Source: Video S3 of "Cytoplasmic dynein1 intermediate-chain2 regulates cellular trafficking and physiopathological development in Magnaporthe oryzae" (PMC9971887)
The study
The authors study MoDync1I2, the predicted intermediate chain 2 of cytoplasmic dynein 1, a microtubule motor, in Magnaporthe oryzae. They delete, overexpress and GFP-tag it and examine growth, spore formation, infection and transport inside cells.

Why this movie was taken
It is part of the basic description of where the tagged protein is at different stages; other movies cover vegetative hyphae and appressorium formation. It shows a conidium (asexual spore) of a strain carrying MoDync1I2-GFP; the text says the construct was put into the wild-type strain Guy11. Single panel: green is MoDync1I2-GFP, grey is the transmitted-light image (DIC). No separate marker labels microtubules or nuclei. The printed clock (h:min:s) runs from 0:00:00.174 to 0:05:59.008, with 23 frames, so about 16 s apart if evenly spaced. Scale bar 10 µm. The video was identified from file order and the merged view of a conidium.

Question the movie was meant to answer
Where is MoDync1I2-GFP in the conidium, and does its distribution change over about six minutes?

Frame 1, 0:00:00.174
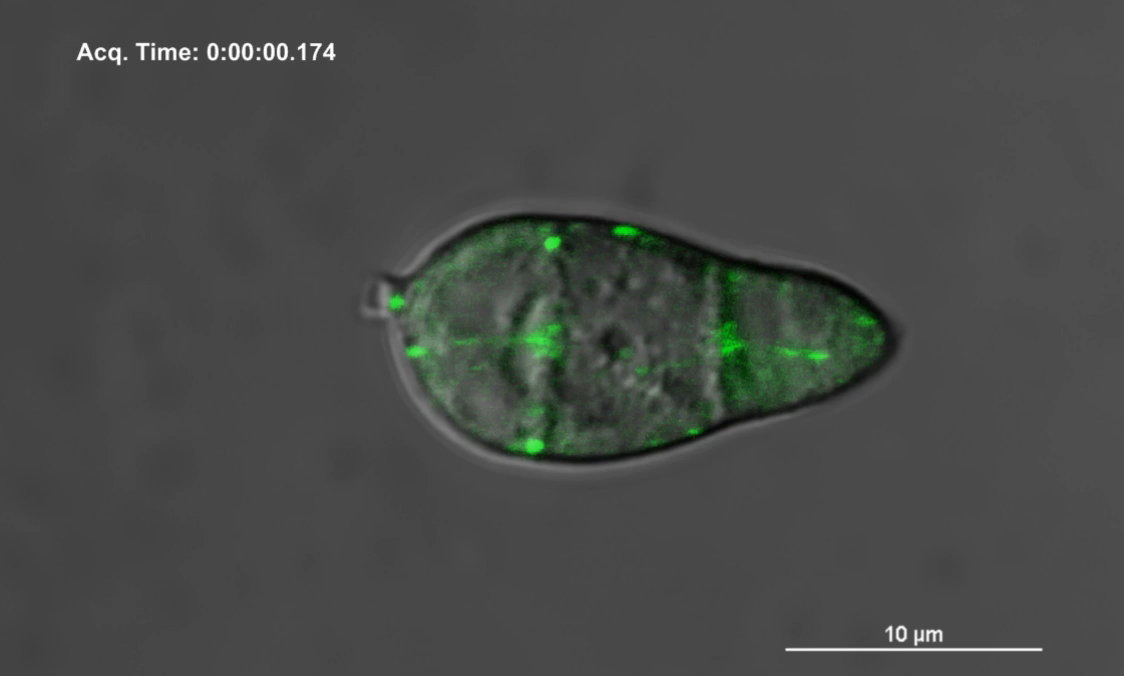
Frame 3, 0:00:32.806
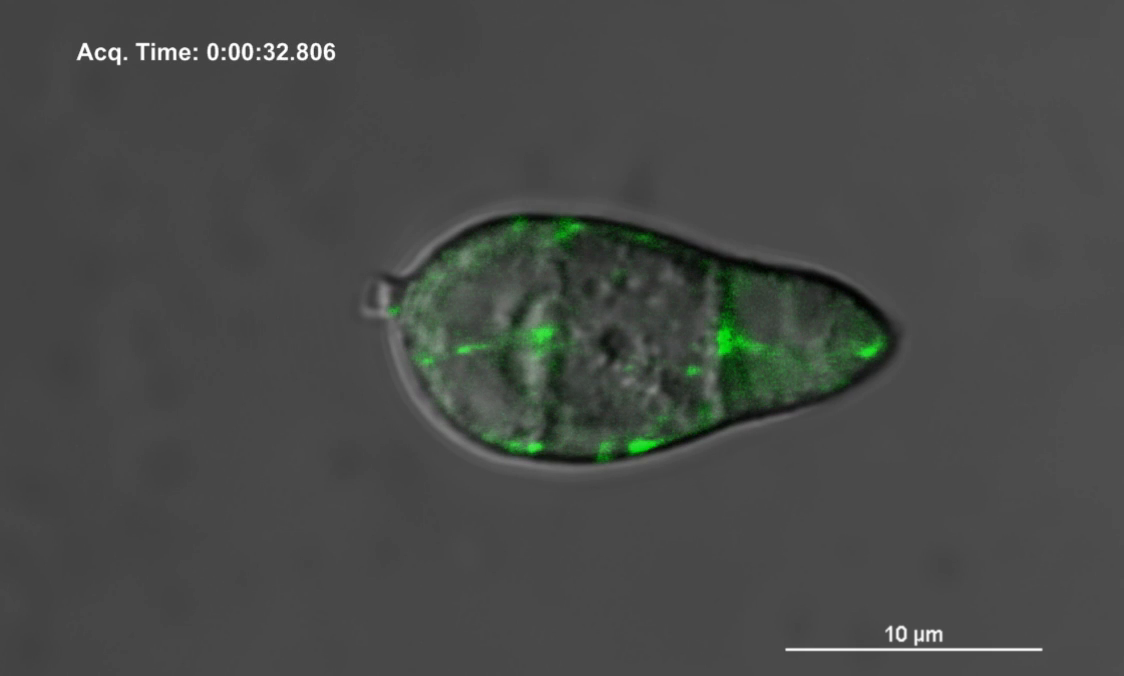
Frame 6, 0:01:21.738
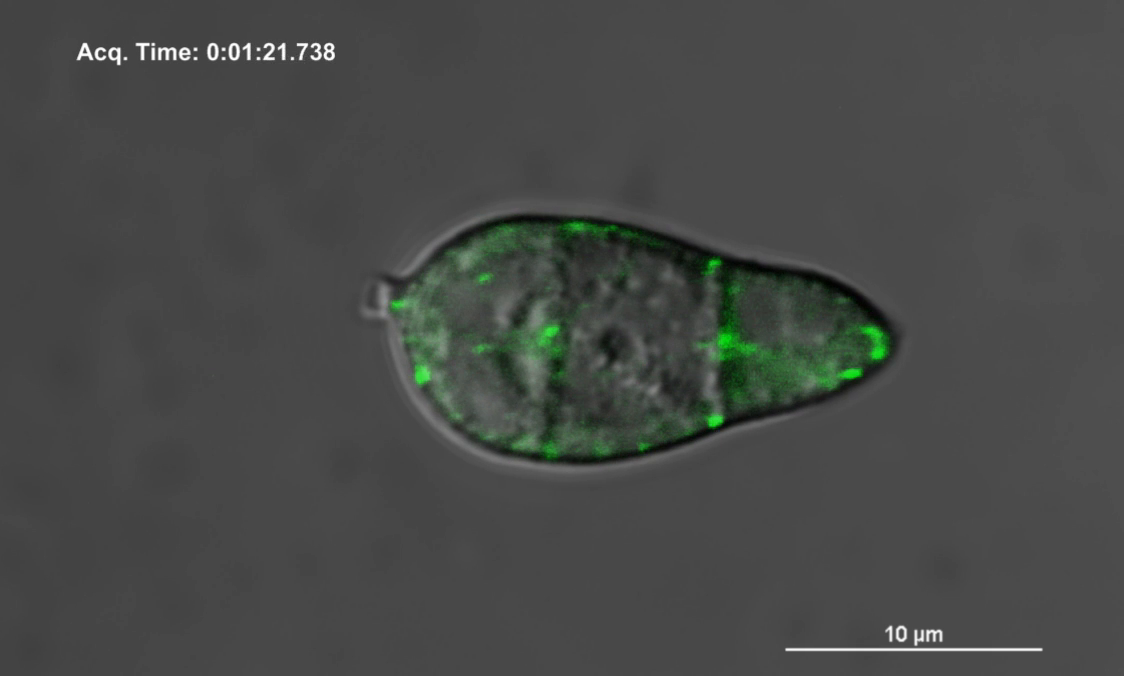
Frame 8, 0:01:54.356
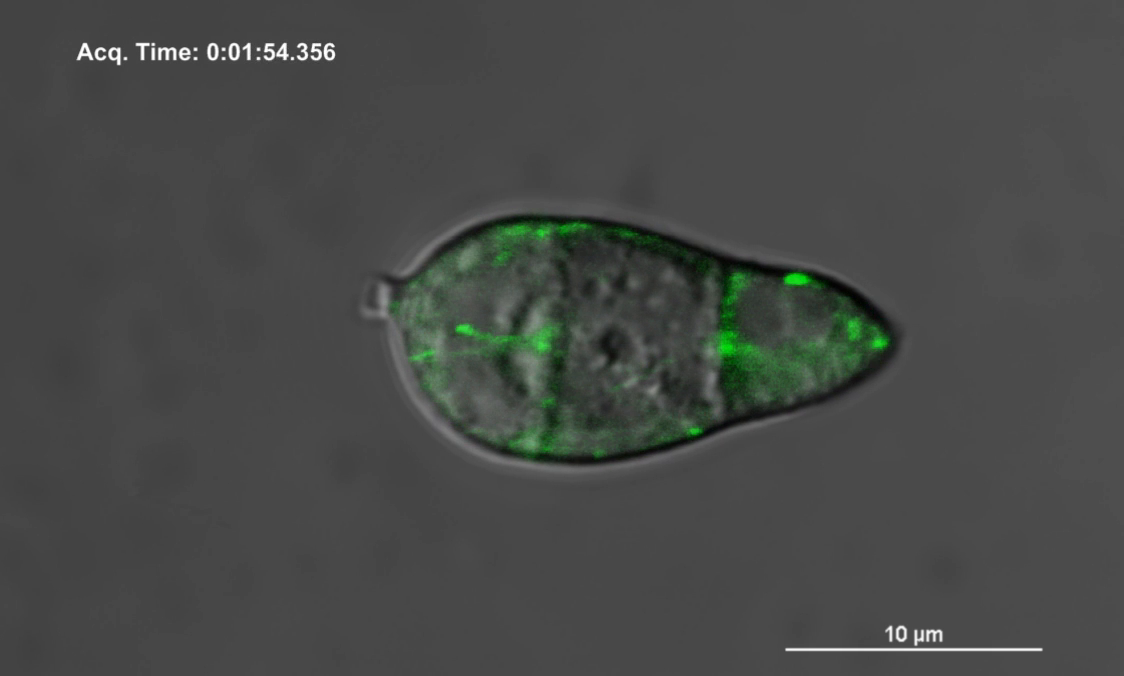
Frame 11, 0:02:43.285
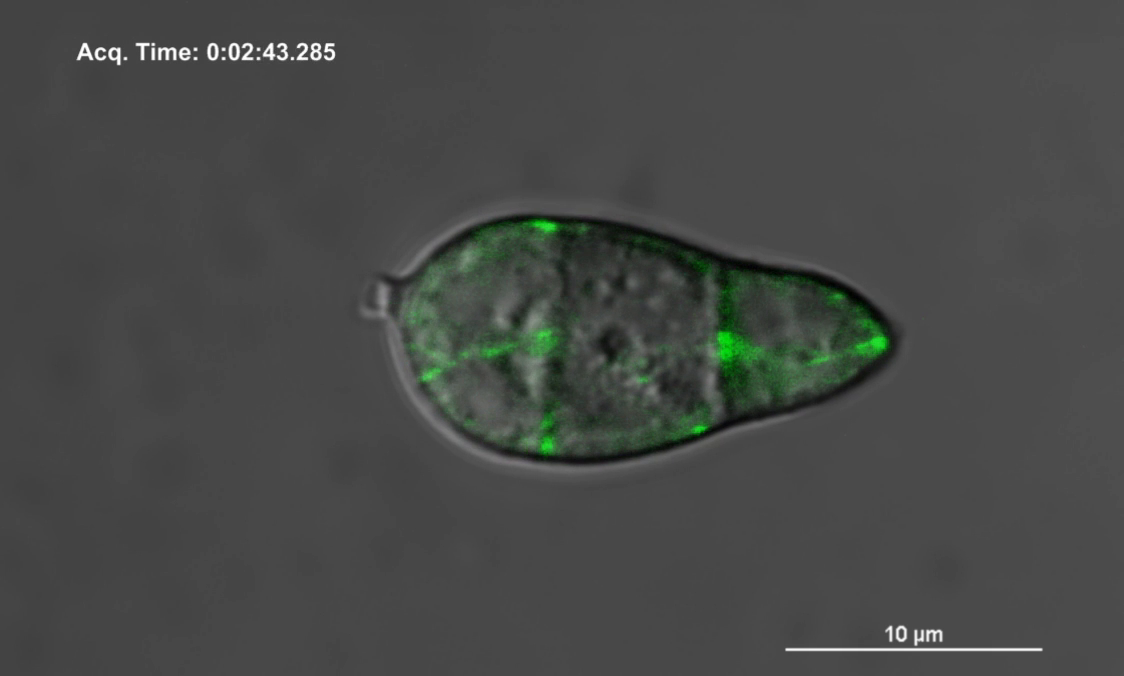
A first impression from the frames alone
Dynein fills and empties the apical tip in repeated bursts without outgrowth. Seen: the tip is nearly empty in frames 1 to 2, fills in 3 to 6, shrinks by 8 to 9, brightens at 11, is weak at 14, strong at 19 to 20, weak at 22 and a bright wedge at 23. The outline does not bulge. Known: in other fungi dynein gathers at microtubule plus ends. Inference: clusters of microtubule ends or cargo arrive in waves, or the apical cortex captures and releases dynein. The tip could be a site primed for germination. The late bursts are strong even though total signal has fallen, so bleaching does not explain them.

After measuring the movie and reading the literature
Motor protein spots crowd a resting spore's tip
In the one resting rice blast spore filmed, a tagged part of the dynein motor was enriched at the pointed tip and rose and fell there over six minutes, most simply by the ordinary turnover of dynein spots, although no microtubule marker or 3D movie was available to prove that.

What could not be tested comes first. This is one spore, one optical plane, a frame every 16 s, no microtubule marker and no follow-up to germination. The cause of what is seen is therefore inferred.

The rise and fall itself is real, in 1 of 1 ungerminated spore filmed. Relative to the spore median, tip signal climbs from 1.7 to 7.5 by frame 5, drops to 2.6 at frame 9 and reaches 9.0 at frame 23. The green-only file of the same recording agrees (r=0.999). The spore median fades by about 40%, yet late tip peaks nearly equal the early one in absolute terms. Drift and focus do not explain it well, and the wall does not advance beyond about 2 pixels.

The pointed end is special in how much dynein it holds: highest of 21 cortical arcs and about 2.6 times its area share of spots. It is less clearly special in how it fluctuates. Its relative variability lies within the range of the other arcs, there is no period, and spot number is no more variable than chance, though that count merges touching spots. Some measurements point the other way: a narrower tip arc is correlated from frame to frame (0.41, p=0.003), as are several other arcs; its SD/sqrt(mean) is the highest of 21, by a hair; and its normalised level drifts upward, as in some other arcs. Regulated capture is therefore unlikely but not excluded, and neither is movement through the focal plane.

One hypha shows the same flicker at its tip (CV 0.79). The pointed end of one germinated spore does not.

Rods on a line from the apical septum to the tip suggest microtubules ending there, as in Aspergillus hyphae. Comets with turnover of about 10 to 98 s, known in Ustilago, would give such a trace.

The paper states plus-end localisation at all stages without a time course in the passages read. Its figures are mixed: the 3D spore is bright at the tapered end, another spore is not, and in Fig. 2C the germ tube seems to leave the broad end. That speaks against the pointed end being the fixed germination site. The nearest published result is Arp1, a dynactin subunit, concentrating at one site in some ungerminated Colletotrichum conidia and at branch sites before growth.

Verdict: a confirmed observation, probably an ordinary mechanism, with the germination idea untested. What is left as new is apical dynein enrichment, fluctuating within tens of seconds, in a single rice blast spore.

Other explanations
(1) Spots moving in and out of one optical section: about 20% as the main cause. For: single plane, 16 s steps, slight DIC softening from frame 21. Against: tip signal unrelated to DIC sharpness (-0.15). The z-stack test cannot be run.
(2) Regulated apical capture and release or coordinated waves: about 12%. For: narrow-arc autocorrelation, highest SD/sqrt(mean), upward drift, septal spot one frame earlier r=0.39 (several lags tried, uncorrected). Against: no period; count not overdispersed (weak test); CV ordinary; axial rods not significantly coupled (r=-0.01 same frame, 0.29 leading).
(3) Bleaching, drift or display artefact: under 3%.
Separate question, not exclusive: enrichment marks a germination site, about 12%. For: Arp1 precedent; bright tapered end in the 3D spore, Fig. 2D; germ tube at the pointed end in mmc6. Against: Fig. 2B spore has subapical spots; in Fig. 2C the germ tube appears to leave the broad end, so by eye 1 of 2 germinated spores used the pointed end; the filmed spore was not followed.

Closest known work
PMC8304394 (opened, passages): nearest. Arp1 (dynactin) in Colletotrichum graminicola moves to a branching site before growth and concentrates at one site in several ungerminated conidia in chemotropic assays, unlike dormant ones. Same: dynein-dynactin machinery at one site of a conidium without outgrowth. Left as new: an intermediate-chain tag, in M. oryzae, enriched and fluctuating within tens of seconds at the pointed end of one spore.
PMC5476193 (opened, passages): Ustilago dynein comets, EB1 retention plus stochastic crowding, turnover half-times about 10 and 98 s. Differs: hyphal cells.
PMC9802684 (opened, passages): Aspergillus GFP-dynein comets at hyphal tips; minus ends at spindle-pole bodies or septa. Differs: hypha.
PMC8633829 (opened, passages): model in which plus ends reach the tip, pause and lose capture ability on catastrophe. Differs: hypha.
PMC3741187 (opened, passages): Neurospora EB1 comets in conidia too, less abundant. Differs: not dynein.
PMC10932144 (opened, passages): M. oryzae EB1 homologue; no conidial tip dynamics in passages read.
PMC13075794, PMC4238974 (abstracts only): tip oscillations in Neurospora fusion (about 8 min in the second); other proteins.

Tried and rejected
Periodicity (Fisher p=0.98): with 23 points only a strong rhythm would show, and no synthetic positive control was run. Overdispersion of spot number (0.57): none, but the test is blunt. Coupling to septal spot (0.30 same frame, 0.39 septum earlier) and axial rods (-0.01, 0.29 rods leading): weak, several lags tried, not claimed. Outgrowth: none above about 2 px. Check that the variability measure works: CV 0.79 at the flickering hyphal tip, 0.12 at the steady septal spot. Arc 0 is tapered, so part of its enrichment may be geometry.

